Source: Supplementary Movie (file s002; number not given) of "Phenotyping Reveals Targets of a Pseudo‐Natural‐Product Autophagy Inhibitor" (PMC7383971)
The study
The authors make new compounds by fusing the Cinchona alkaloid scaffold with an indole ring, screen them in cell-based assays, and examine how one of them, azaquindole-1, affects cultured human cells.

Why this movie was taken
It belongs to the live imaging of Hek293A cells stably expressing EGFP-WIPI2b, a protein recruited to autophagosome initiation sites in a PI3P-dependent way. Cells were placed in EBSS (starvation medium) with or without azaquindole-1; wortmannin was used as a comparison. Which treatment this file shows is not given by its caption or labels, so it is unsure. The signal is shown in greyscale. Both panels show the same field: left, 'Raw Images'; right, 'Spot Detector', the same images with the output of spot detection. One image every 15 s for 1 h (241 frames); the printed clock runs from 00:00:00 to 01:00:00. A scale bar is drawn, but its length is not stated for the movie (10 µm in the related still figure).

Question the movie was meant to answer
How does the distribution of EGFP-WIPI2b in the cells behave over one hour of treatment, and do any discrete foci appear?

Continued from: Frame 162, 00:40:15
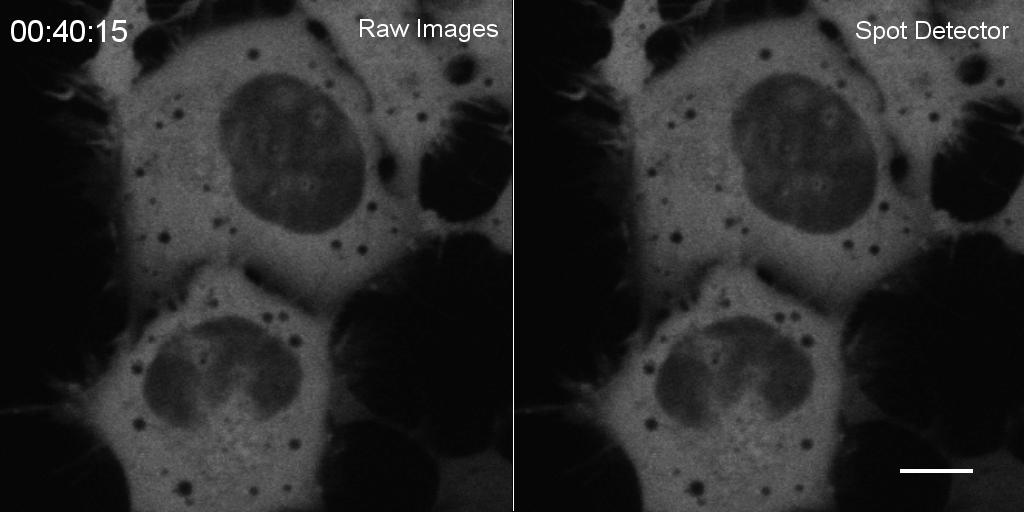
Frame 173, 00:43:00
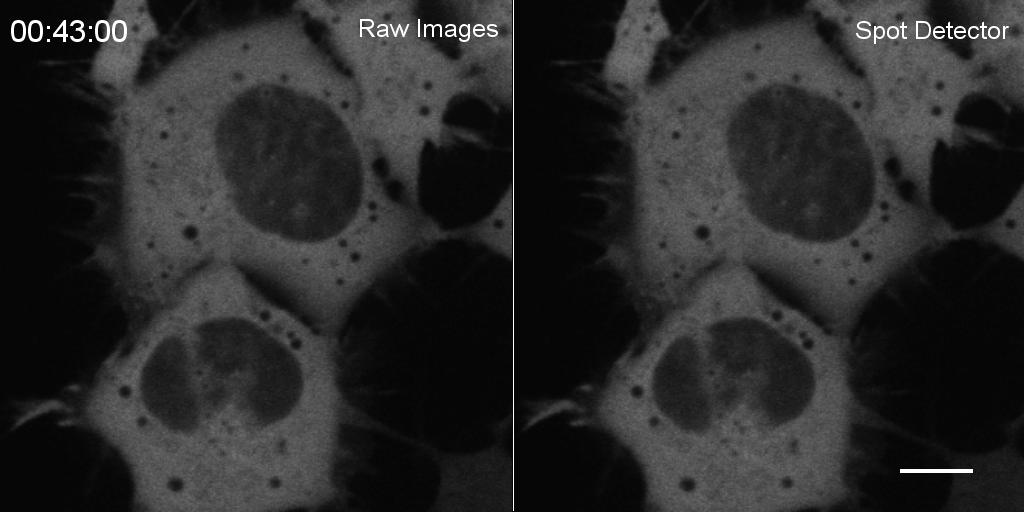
The two central cells keep re-engaging on one side of the lower cell's peak only. Its rounded tip and left-hand notch straighten into a triangular margin by about 42:00, while the cleft on the right becomes a longer, continuous dark slit. The near-closure I described at 40:15 was therefore not completed, although focus may affect the slit's width. The gap between the upper cell and its right-hand neighbour also lengthens into a two-lobed opening by 41:15. By 43:00 the right-hand neighbour's margin sends a strand across the cell-free space beside it.

In the upper cell, the body formed at 40:15 moves toward the nucleus. It touches a smaller one at 41:15 and stands alone at 41:30, probably after another fusion. Such repeated mergers suggest that the excluding bodies grow at least partly by coalescing. The lower nucleus's bright groove softens, then returns sharper, favouring focus over steady deepening.

WIPI2b remains soluble, with no lasting puncta or detector marks at forty-three minutes, leaving low PI3P or an upstream block favoured.

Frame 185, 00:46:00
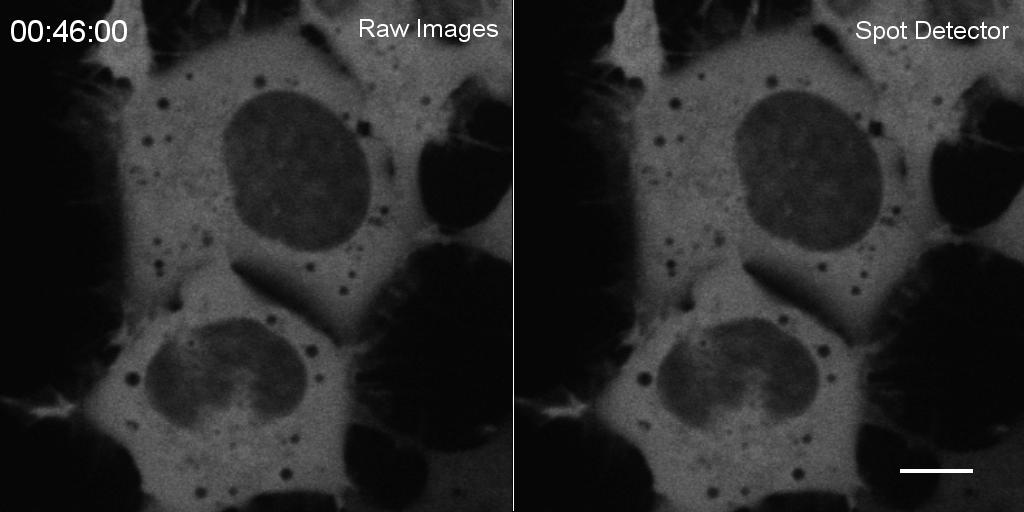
The two central cells keep separating on one side of the lower cell's peak: the slit there widens gradually into a longer, darker wedge by 46:00. On the other side, the straight margin I described earlier becomes a rounded lobe from about 44:00, and a small pocket persists beside it from 45:30. Contact therefore holds mainly at the peak. The upper cell and its right-hand neighbour do the opposite. Their two-lobed gap collapses to one round hole by 44:00 and nearly vanishes by 45:00, with a small opening higher up the border at 46:00. The neighbour's strand does not last, but a thin veil of cytoplasm, probably a lamella, covers the upper end of the cell-free space.

The lower nucleus's bright groove fades by 44:30 to a patch around a small body. The upper nucleus's streaks and the upper cell's side fibres also fade, so a focal shift probably contributes.

WIPI2b stays soluble without lasting puncta or detector marks, so low PI3P or an upstream block remains favoured.

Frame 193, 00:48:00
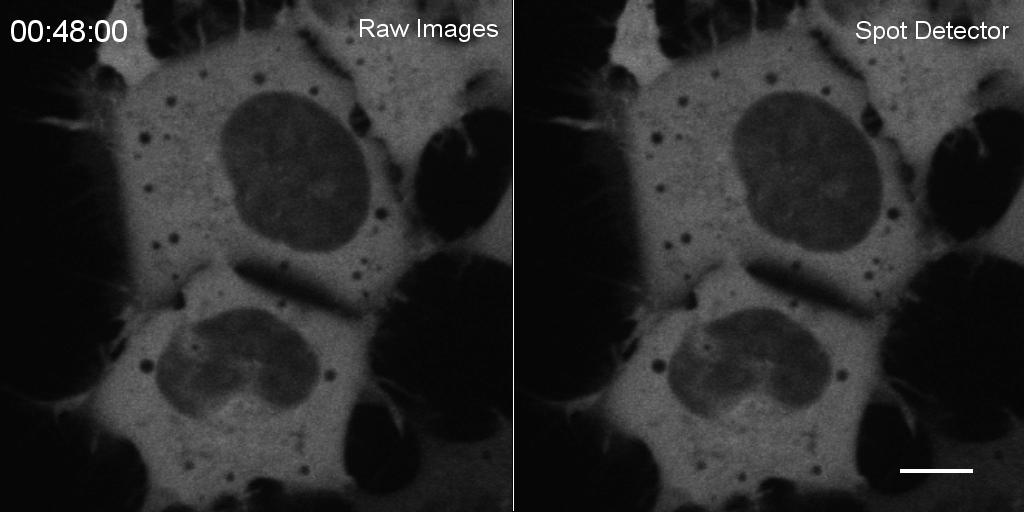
The lower cell shifts its body toward its neighbours while the upper cell stays put. Its nucleus and the WIPI2b-excluding body beside it move together, whereas the upper nucleus barely changes position, so this is cell movement and not stage drift. The cell's shoulder rises along the central cleft, swinging it from a steep wedge to a flatter, more even slit by 48:00, without clear further widening. The opposite tip draws in, leaving thin branched processes, probably retraction fibres. Actomyosin contraction against uneven adhesions could drive this.

Between the upper cell and its right-hand neighbour, the near-closure I noted earlier reverses: a lens-shaped opening appears by 46:45, and by 48:00 two separate openings line the border. The upper cell's side fibres also return, supporting a focal cause for their earlier fading.

WIPI2b remains soluble at forty-eight minutes. Faint lines at the lower nuclear cleft probably mark envelope folds; no lasting puncta or detector marks appear, so low PI3P or an upstream block stays favoured.

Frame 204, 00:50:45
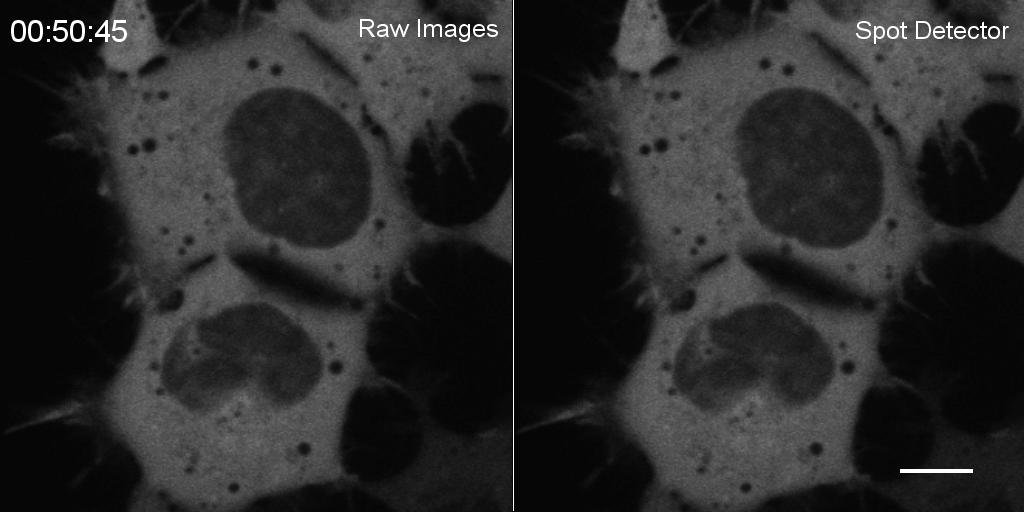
The upper cell now spreads along its free side, which had mostly been drawing inward. From about 49:00 its smooth margin gives way to a feathery fringe with fine spikes, which grows and persists, probably actin-driven lamellae and filopodia. A focal shift toward the substrate may add to this, since the lower cell's long thin process also sharpens by 50:15.

The same cell's lower corner advances over its neighbour, so the notch beside the lower cell's peak becomes a narrow slit by 50:45, ending in a small pocket. Contact still holds at the peak, and the larger cleft beyond it hardly changes. The right-hand neighbour sends branched protrusions into the cell-free space, while the two openings along its border with the upper cell collapse into a crooked slit.

WIPI2b stays soluble at nearly fifty-one minutes. Mottling at the lower nuclear cleft does not condense, no excluding body gains a clear rim, and the detector marks nothing, so low PI3P or an upstream block remains favoured.

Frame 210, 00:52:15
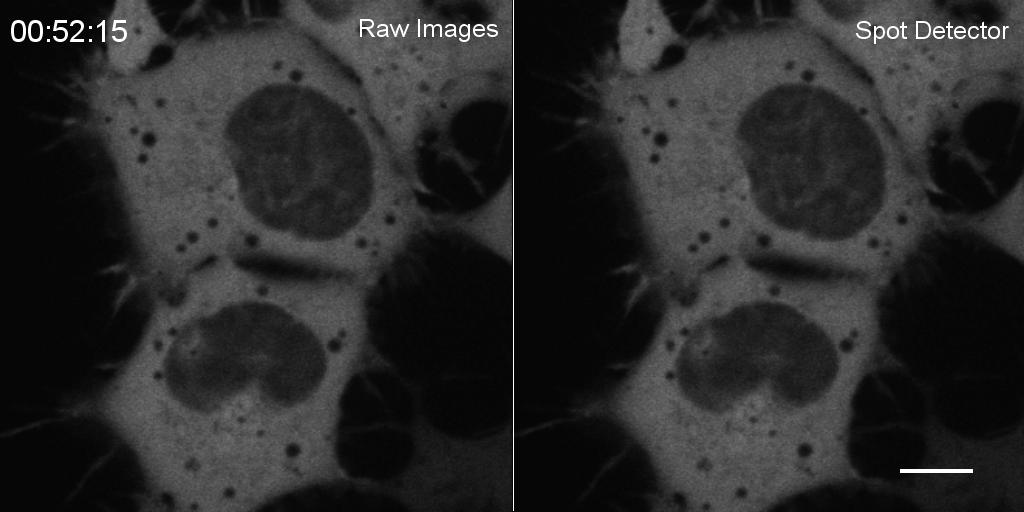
The lower cell advances its shoulder along the central cleft, narrowing it and swinging it from an oblique wedge to a flatter slit, fastest around 51:15–51:30. Its nucleus barely follows, so this is probably local protrusion, unlike the earlier shift of the whole cell body. By 52:15 the cleft's far end is fading and the small pocket beyond the peak is largely filled with cytoplasm, consistent with margins re-engaging on both sides. The right-hand neighbour's branched protrusions give way to a broader margin that covers part of the cell-free space, probably as lamellae spread between them.

The upper nucleus regains its network of lines from 51:15, while excluding bodies sharpen beneath it and the lower nucleus's dividing band fades. These joint changes favour a new focal level through envelope folds, which may also exaggerate the closure.

WIPI2b remains soluble at 52:15. The mottling among bodies at the lower nuclear cleft stays diffuse and the detector marks nothing, so low PI3P or an upstream block remains favoured.

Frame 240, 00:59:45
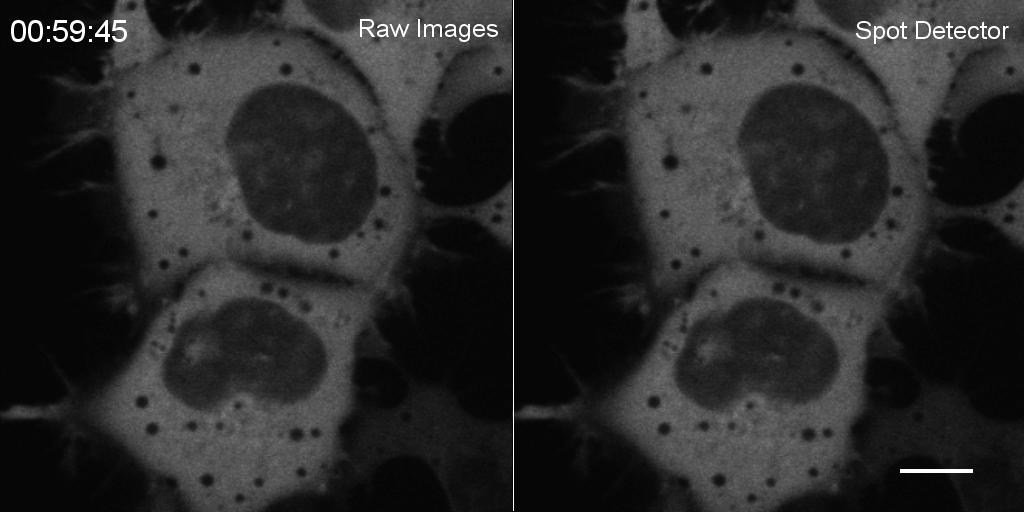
WIPI2b ends the hour as a soluble cytosolic pool, without a lasting discrete punctum or a detector mark in either central cell. A late brightening beside the upper nucleus stays mottled. A small body in the lower nuclear cleft has a brighter surround from about 56:45, but this is no brighter than cytoplasm elsewhere in the cell and does not intensify, so it does not read as recruitment. In other HEK293 cells, starvation produces wortmannin-sensitive WIPI2b puncta (PMC4104028), so this fits inhibited PI3P production or a block upstream; these two cells cannot show which, or which compound was used.

The WIPI2b-excluding bodies reach their largest size, about 2 µm for the biggest (if the bar is 10 µm). On the upper cell's free side several bodies touch between 56:00 and 57:15 and one large body remains by 57:45, with small remnants beside it that soon fade, probably through fusion, though overlap is possible.

The cells remain motile. The right-hand neighbour's strands thicken around 53:30 into a bright knot, which is gone by 55:15 and leaves a thin strand, while a process carrying excluding bodies reaches toward the upper cell below them. A dim cell spreads beside the lower cell, mostly by 57:15, leaving only a small gap. The central cleft persists, although the lower cell's peak pushes up beside it.

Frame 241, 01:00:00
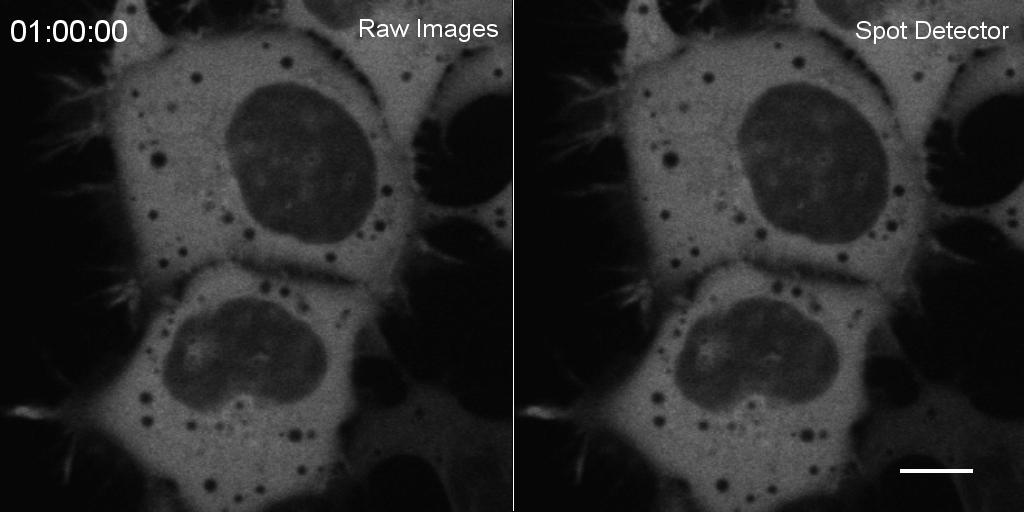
WIPI2b ends the hour as it began, a soluble cytosolic pool with no discrete cytoplasmic punctum in either central cell and no detector mark. The bright mottling beside the upper nucleus largely softens in this last 15 seconds, which argues against a forming initiation site. The small body in the lower nuclear cleft keeps its surround, which is still no brighter than cytoplasm elsewhere in the cell after more than three minutes and so probably reflects nearby cytosol, not recruitment. Low PI3P or an upstream block therefore remains favoured, with the treatment still unidentified.

Fine spikes and the lower cell's long process sharpen, more small excluding bodies appear in the upper cell, and tiny ringed bodies emerge in its nucleus. Such simultaneous changes probably reflect a slight focal shift, with the rings again fitting cytoplasm-filled envelope folds. The central cleft now runs almost continuously over the lower cell's peak, so contact there may be loosening, though the same shift could explain it.

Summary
EGFP-WIPI2b reports early autophagosome building. From other work, starvation activates ULK1 and VPS34, and the PI3P they produce draws WIPI2b from the cytosol into puncta, where it recruits ATG16L1 for LC3 attachment; in HEK293 cells these puncta are wortmannin-sensitive (PMC4104028). In the two central Hek293A cells that redistribution never visibly occurred: WIPI2b stayed a soluble cytosolic pool, sparser in the nuclei, from 00:00 to 60:00. Brief mottling beside the nuclei did not condense into lasting foci.

The cells remained active. WIPI2b-excluding bodies, probably endosomes or lysosomes, became more numerous and swelled over the hour: the largest were about 1 µm across at the start, 1.5 µm by 18:30 and 2 µm at the end (if the bar is 10 µm), with a pause around 26:00–31:00. Neighbouring bodies repeatedly merged. The cells also parted and re-engaged along their shared border: bridged pockets at 18:30, a large lens at 33:00–36:00, a wedge at 46:00 and a slit at 60:00.

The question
EGFP-WIPI2b stays diffuse in the cytosol for the hour, and no persistent discrete cytoplasmic focus appears in either central cell. The movie answers this descriptive question clearly for these cells and this focal plane: the spot detector marks nothing in any frame. The paper's companion movie shows that the same display marks puncta when they exist: its cells carry bright foci from the first frame, which become more numerous over the hour. The mottling and ringed bodies late in this movie are no brighter than ordinary cytoplasmic texture and do not count as recruitment.

It answers the cause only partly. Suppressed PI3P production or an upstream block is my best guess, and the swelling of the excluding bodies fits PI3P loss. Azaquindole-1 and wortmannin both remain possible, and the companion shows different cells under a treatment that is also unlabelled.

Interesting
First, the WIPI2b-excluding bodies enlarge and coalesce, while comparable bodies in the companion stay few and small. In other cells the VPS34 inhibitor VPS34-IN1 enlarges and vacuolates Rab5 and Rab11 endosomes within about an hour (PMC8946653), and loss of PI(3,5)P2, which is made from PI3P, makes lysosomes coalesce (PMC8610251). Another possibility is ion trapping: basic amine drugs swell late endosomes and lysosomes (PMC4614855), and a Cinchona-derived compound probably carries such an amine. I am confident of the enlargement and the mergers, unsure of identity and cause. Rab5, Rab11 and LAMP1 labels, a PI3P probe, and bafilomycin A1, which stops amine trapping, would separate these.

Second, the central cells open and close pockets between them while contacts persist nearby, as at 18:30, 36:45 and 46:00. Uneven contractility or weakened adhesion could explain it. I am confident of the reversals, not the mechanism; membrane, actin and cadherin imaging with untreated controls would help.

Third, WIPI2b-containing lines and rings recur in the nuclei, notably at 18:30, 36:45 and 60:00. They are probably cytoplasm-filled envelope folds (moderate confidence), but nuclear WIPI2b structures are possible. Lamin co-labelling, z-stacks and an EGFP-only control would separate these.

